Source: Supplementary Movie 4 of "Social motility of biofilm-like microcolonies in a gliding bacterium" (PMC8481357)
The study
The authors grow the soil bacterium Flavobacterium johnsoniae, a rod-shaped species without flagella or pili whose single cells move by gliding, in small drops of medium under fluorinated oil on glass. They film wild type and mutants over many hours to study how the cells behave as a population.

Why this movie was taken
It shows the mutant fjoh_0352, a transposon insertion in a homolog of wzz, predicted to act in making the O-antigen of lipopolysaccharide. Matching movies were made of wild type and of a gldD mutant. A 2 µl drop, about 2 mm in diameter, was inoculated at 0 h with about 10^7 CFU/ml and kept at room temperature. Bright field, no stain or fluorescent marker, one panel, 6× magnification (4× objective with 1.5× tube lens). Frames are 5 min apart, from 6 to 24 h after inoculation; 1 s of video is 50 min. No clock or scale bar is visible in the frames supplied. The authors left the drop's rim out of their measurements because of image artifacts there.

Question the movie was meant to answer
How do the arrangement and movement of the mutant's cells in the drop change, if at all, between 6 and 24 h?

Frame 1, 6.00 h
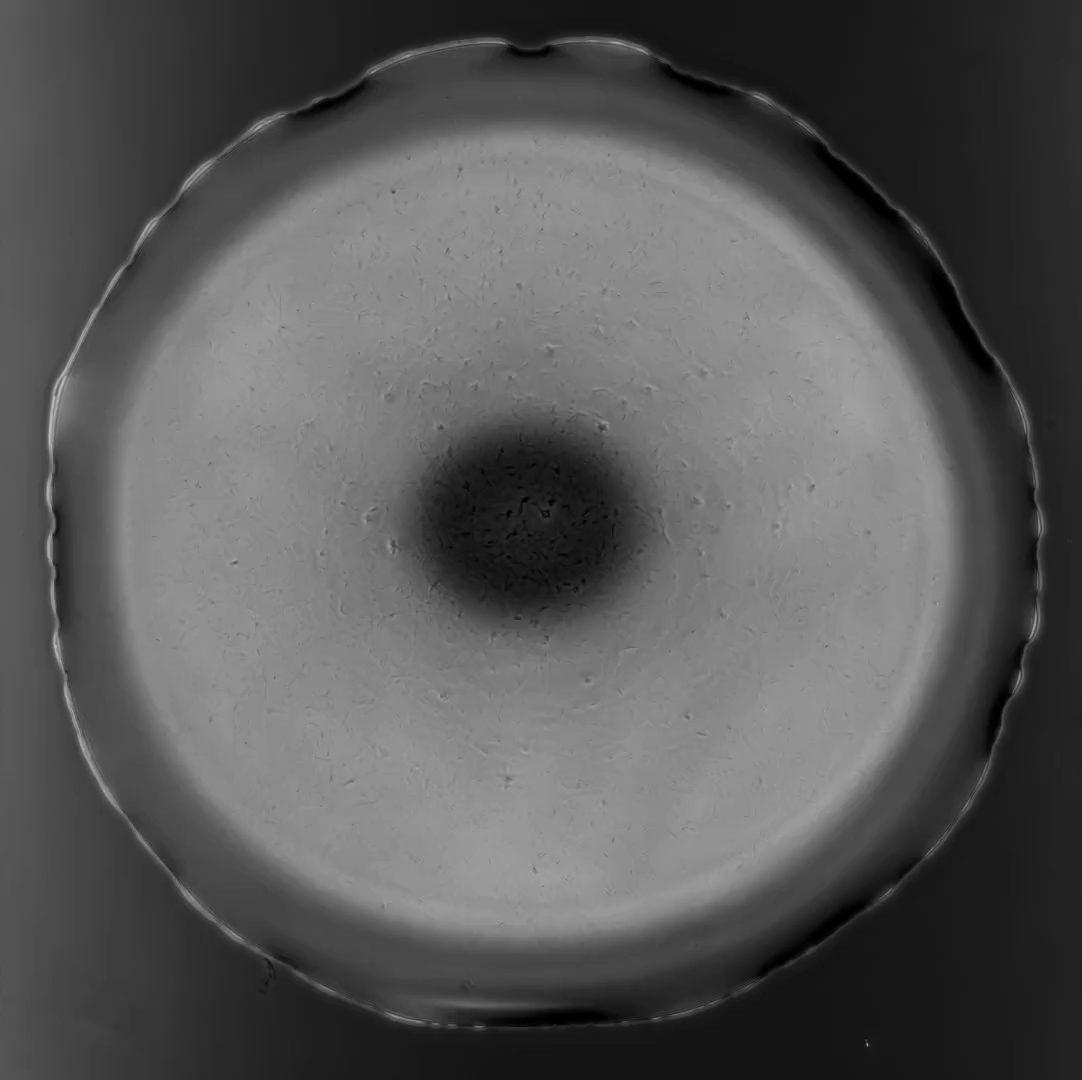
The system is a closed population of *Flavobacterium johnsoniae* in a drop of medium capped by oil, started with roughly 20,000 rods. In this species, known from other work, GldL/GldM motors in the inner membrane use the proton motive force to move adhesins such as SprB along the cell surface. An adhesin that grips a surface drives the cell forward, and the type IX secretion system delivers those adhesins. The cell's outer face also carries lipopolysaccharide. Wzz proteins usually set O-antigen chain length, so losing fjoh_0352 probably alters how cells stick to glass and to each other while leaving the motor genes intact. The movie therefore tests whether a changed cell surface alters collective organisation; the gldD mutant tests loss of gliding machinery.

At 6 h the mutant population is dispersed. Short rods or threads and a few compact specks, about 10–30 µm across, lie scattered over the drop floor with no common orientation and no large aggregates. The larger specks, commoner around the centre, are probably small clusters, since single cells are near the resolution limit here. The dark central disc is probably the curved drop's optics, not a cell mass, because individual specks remain visible through it. One frame cannot show whether cells are gliding.

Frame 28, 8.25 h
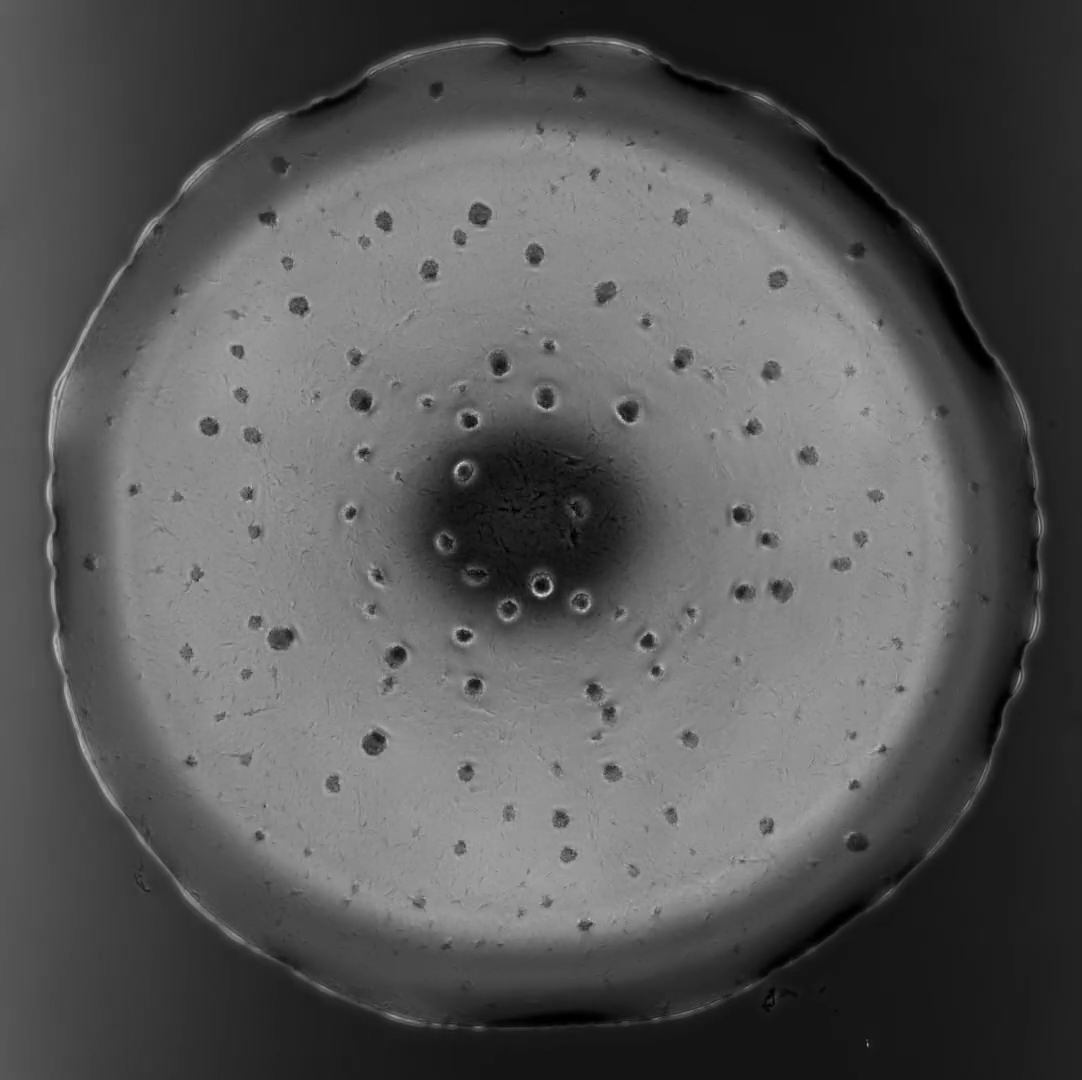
The mutant population is condensing from scattered cells into compact, roughly round microcolonies, so disrupting fjoh_0352 does not abolish cohesion. Small clusters gain contrast by about 6.3–6.8 h, then enlarge. By 8.25 h dozens stud the drop floor, the largest about 50 µm across, while many rods or threads remain dispersed between them.

The cells build these bodies partly by merging: left of and below the drop centre, two clusters are joined at 8.08 h and form one round body by 8.17 h. Recruitment of gliding neighbours and division probably add the rest. Growing from specks of 10–20 µm to 40–50 µm implies a severalfold or greater gain in volume, more than one or two divisions would supply in about two hours. Adhesins or secreted polysaccharide may hold the cells together; in other work *F. johnsoniae* microcolonies have a polysaccharide core (PMC10936215), but neither is visible here.

The microcolonies are already mobile. Followed every 5 min from about 8 h, the fastest cover 15–18 µm/min, and those over the drop centre keep changing arrangement. In other work, cells attached at the base by one pole move such microcolonies (PMC10936215); that fits here, though drift is not excluded.

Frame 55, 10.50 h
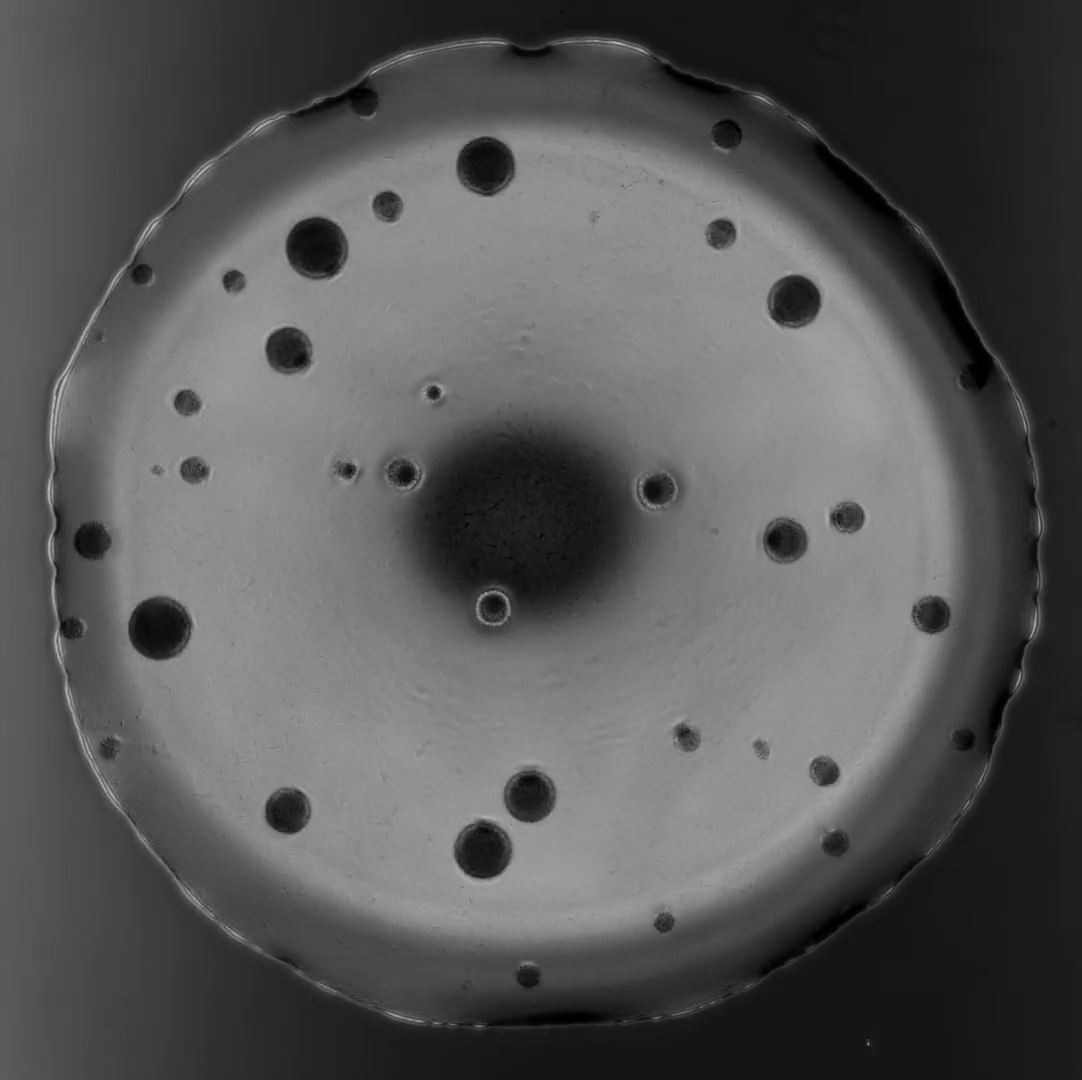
The mutant's microcolonies are coarsening into fewer, larger bodies. Roughly a hundred clusters fall to about 36, and the largest widen from about 50 to 130 µm, at least a tenfold volume gain if spherical and too much for division alone in 2.25 h. Fusion now has good support: between 10.17 and 10.5 h, two touching microcolonies at the lower left become one, and along the upper-left rim a row of three shrinks to two touching bodies and then to a single large one. Their smooth, round outlines suggest that cells rearrange after contact instead of piling up rigidly.

The dispersed rods and threads thin out by about 9.3 h and are sparse by 9.75 h, probably captured by microcolonies, though some may have left the focal plane.

Microcolonies keep changing position, the fastest at about 22 µm/min, and those over the drop centre disappear from it by 9.75 h, leaving the largest mostly toward the periphery. Cells gliding at the base may haul them, but drift is not excluded. Several barely move after 9.75 h, so motion is uneven.

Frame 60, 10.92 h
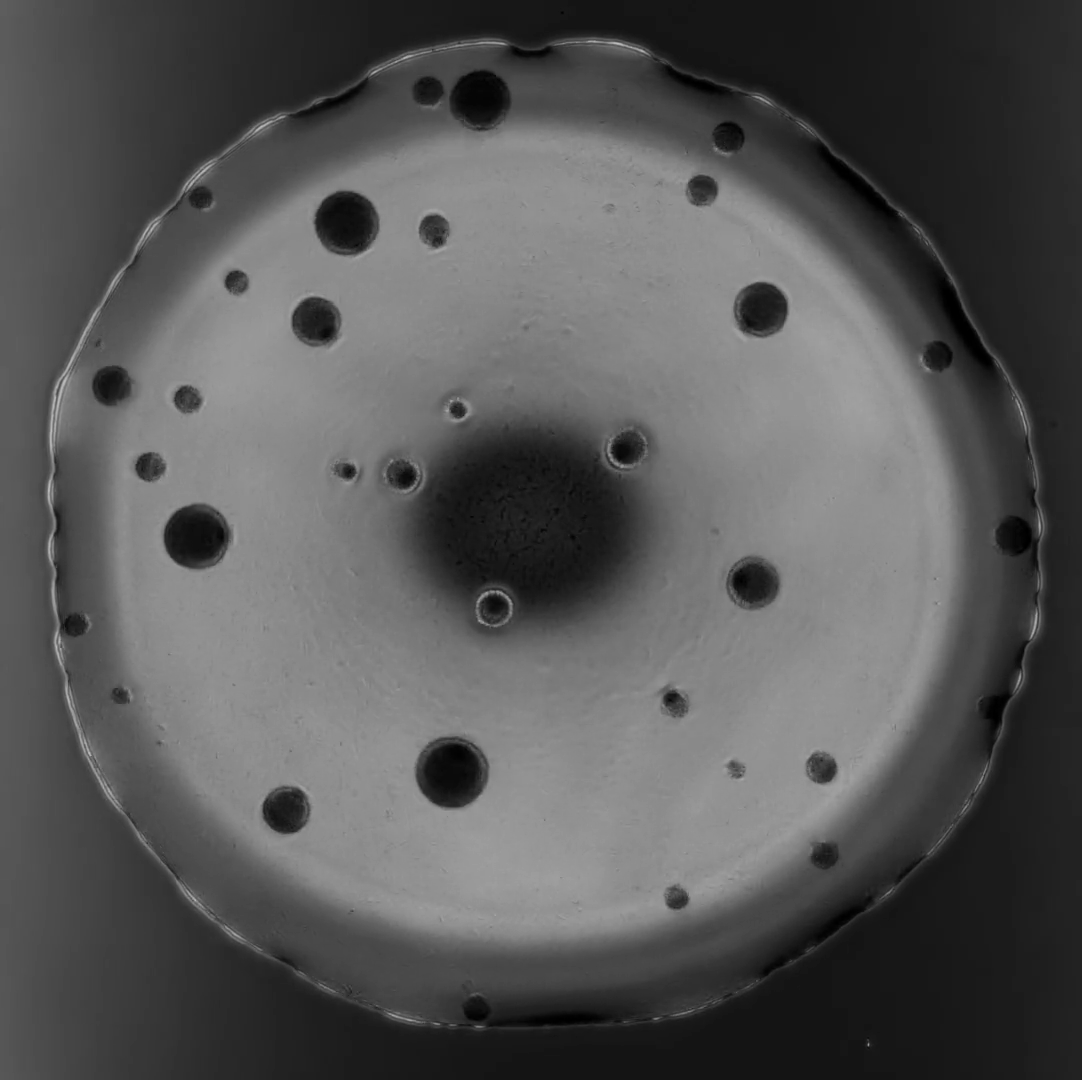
The mutant's microcolonies are travelling, colliding and fusing like viscous droplets, which takes the count from about 36 to 33. Below the centre, two bodies roughly 105 and 115 µm wide join by 10.58 h as an oval and are a single round body by 10.67 h, about 145 µm wide. That is close to their summed volume, so fusion explains the enlargement without appreciable growth. A smaller pair on the right also merges by 10.67 h. Rounding within minutes means neighbouring cells can slide past each other while cohesion, perhaps from adhesins or polysaccharide, minimises the surface.

The movement now looks active. Some microcolonies shift 100–200 µm in different directions while others nearby stay put, which argues against bulk flow, though local currents remain possible. Speeds peak near 20 µm/min, well below the 1–2 µm/s reported for single gliding cells, so basal gliders with poorly aligned pulls could supply them. A small cluster near the left rim turns ragged as it advances, then compacts and partly backtracks, consistent with such changing pulls.

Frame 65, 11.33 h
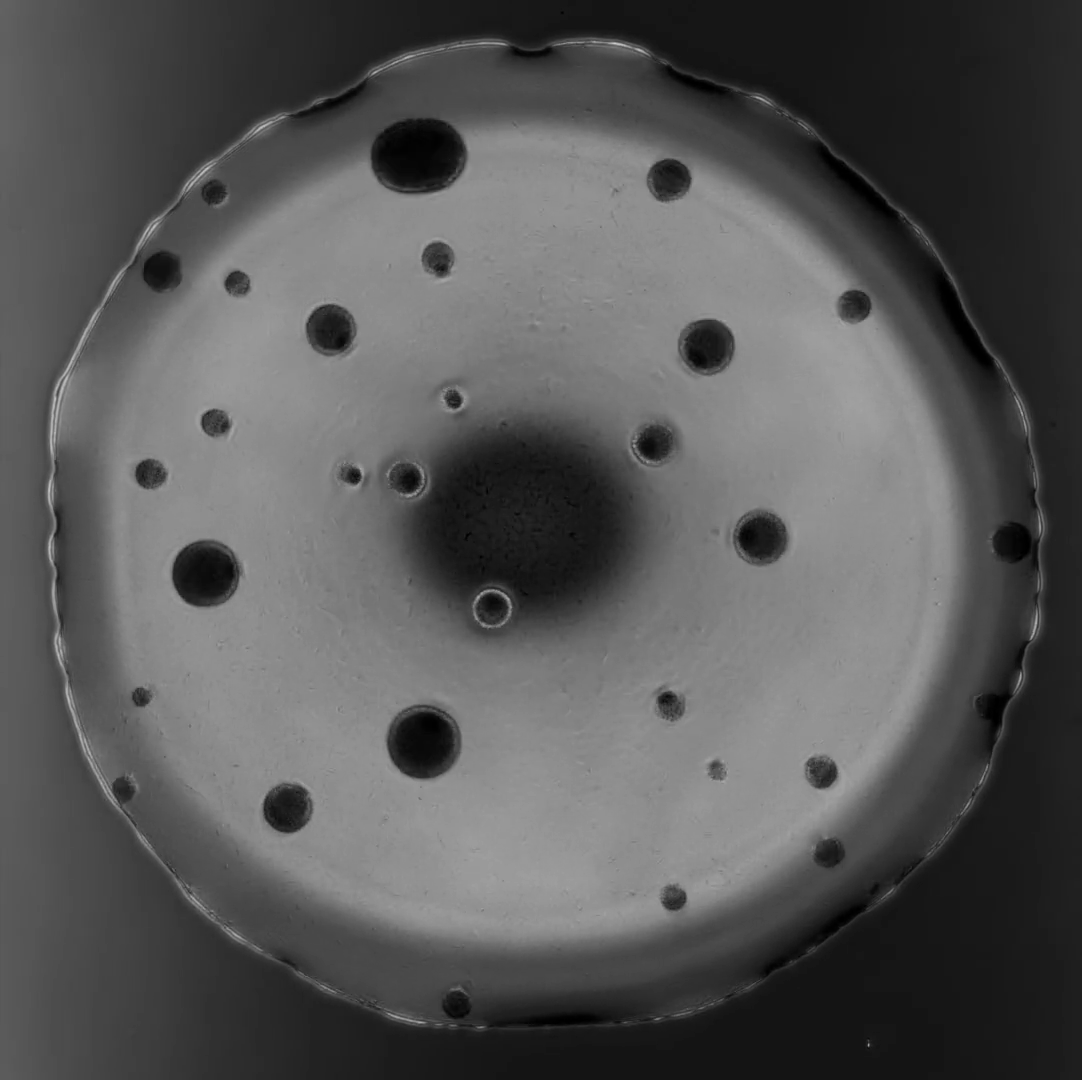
The mutant's microcolonies keep coarsening by collision: three fusions take the count from 33 to 30. Near the upper rim, a large body absorbs its small neighbour by 11.08 h, and a small pair at the upper right touches at 11.08 h and is one round body by 11.17 h. The two largest upper microcolonies, each about 130 µm wide, then close at a steady 15–20 µm/min, nearly touch at 11.25 h and form an oval of about 190 × 150 µm by 11.33 h. Its estimated volume roughly matches their sum, again implying fusion without appreciable growth.

Along the left rim, two microcolonies travel about 250 and 350 µm in opposite directions, while several beside the drop centre barely shift. That weakens bulk circulation and favours local traction, probably by basal gliding cells. The large pair first separated slightly, so chance encounter explains the merger without attraction. Fine specks persist over the centre, so some cells may remain uncaptured.

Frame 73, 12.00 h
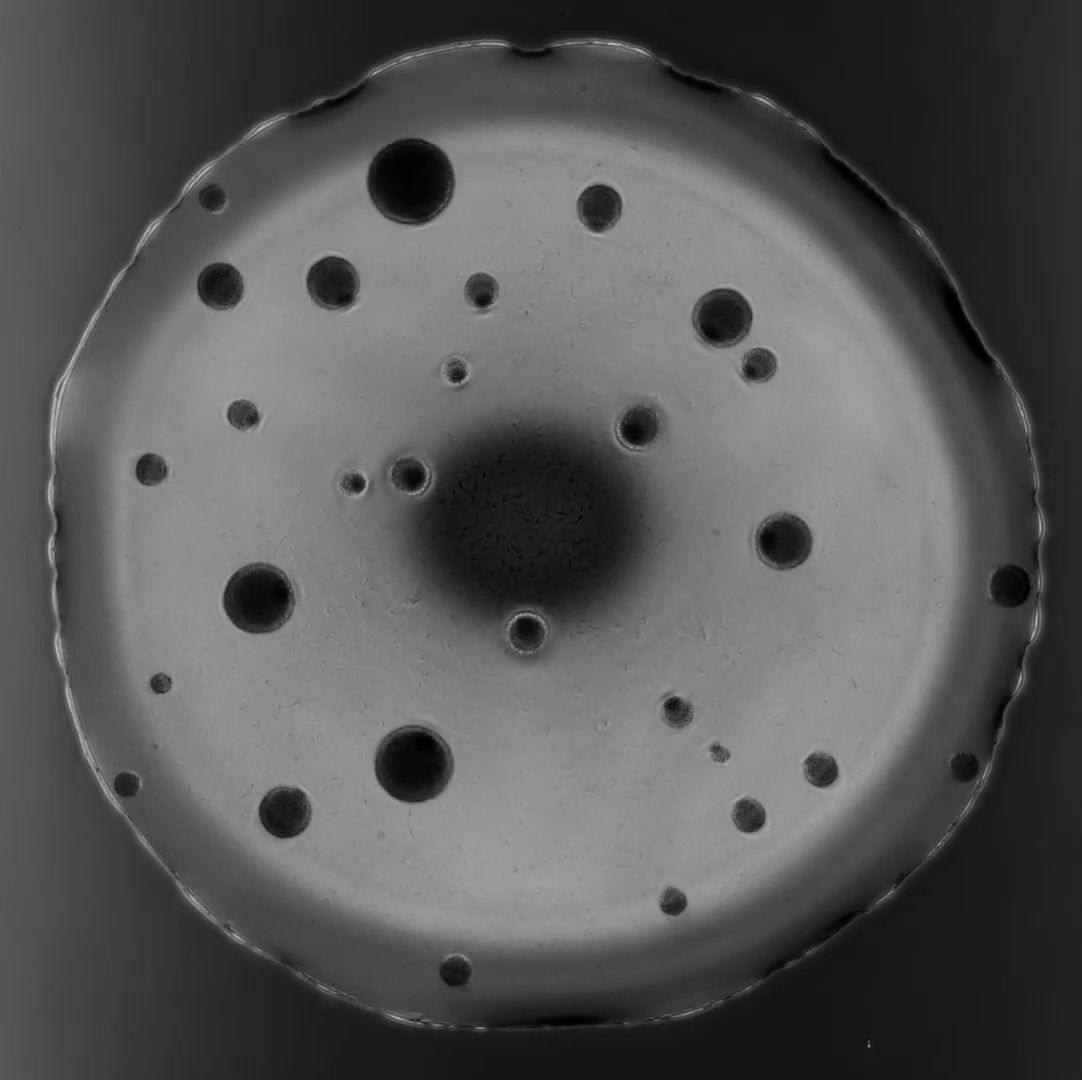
The mutant's microcolonies are still coarsening, but collisions are now scarcer: only one fusion occurs in 40 min, taking the count from 30 to 29. At the upper left, two touching bodies are pear-shaped at 11.58 h and one sphere by 11.67 h. The earlier oval is round by 11.42 h, so its cells can still rearrange freely even at about 170 µm across.

Several bodies that fused with no visible neighbour widen by about 5–8%, roughly 15–25% in volume, which division or capture of loose cells could supply. Rods or short threads are becoming clearer on the drop floor, especially over the centre, so the sparse free population persists and may be regrowing or being shed.

Many peripheral microcolonies move inward, some by 150–230 µm, while others stay put. Basal gliding remains plausible, but this shared bias revives slow circulation as a contributor. One small body at the right has approached a larger one without yet fusing.

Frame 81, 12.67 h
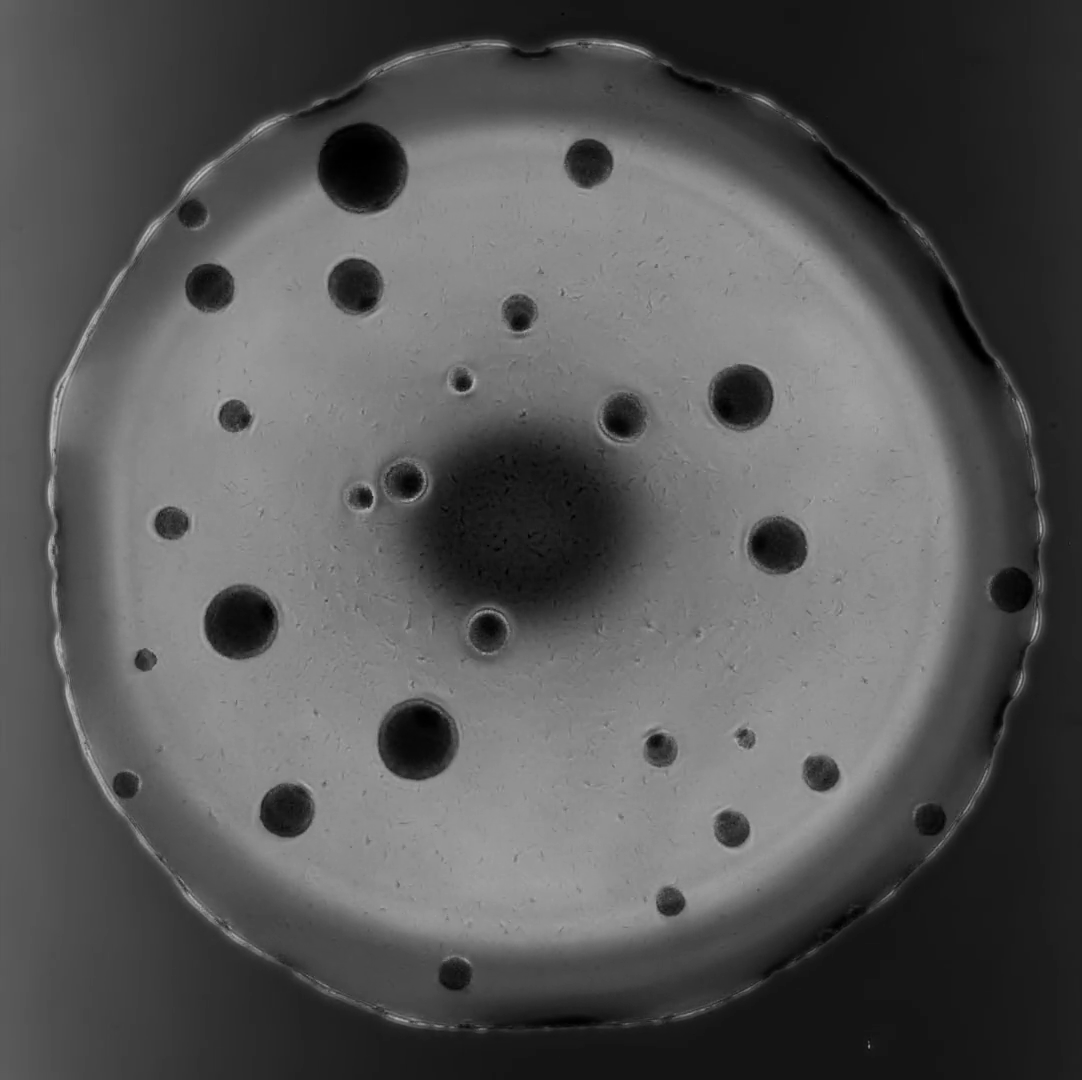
The mutant's microcolonies still merge on contact, but contacts remain rare: one fusion in 40 min leaves 28 bodies. The small body approaching its larger neighbour at the right touches it at 12.08 h, and by 12.25 h the two are one round body about 130 µm wide, close to their summed volume. A close pair left of the drop centre stays separate throughout, so proximity alone does not bring fusion and long-range attraction remains unlikely.

Non-fusing microcolonies widen by roughly 3–7%, or 10–20% in volume, while free rods become more conspicuous across the drop floor. Capture alone would deplete those rods, so division probably now feeds both populations; shedding or rods settling into focus could also contribute.

The inward bias has not persisted: the two uppermost bodies move outward about 100 µm, others travel inward or sideways, and several stay put. This weakens my revived circulation idea and fits local traction, perhaps from gliding basal cells, though no such cells are resolved.

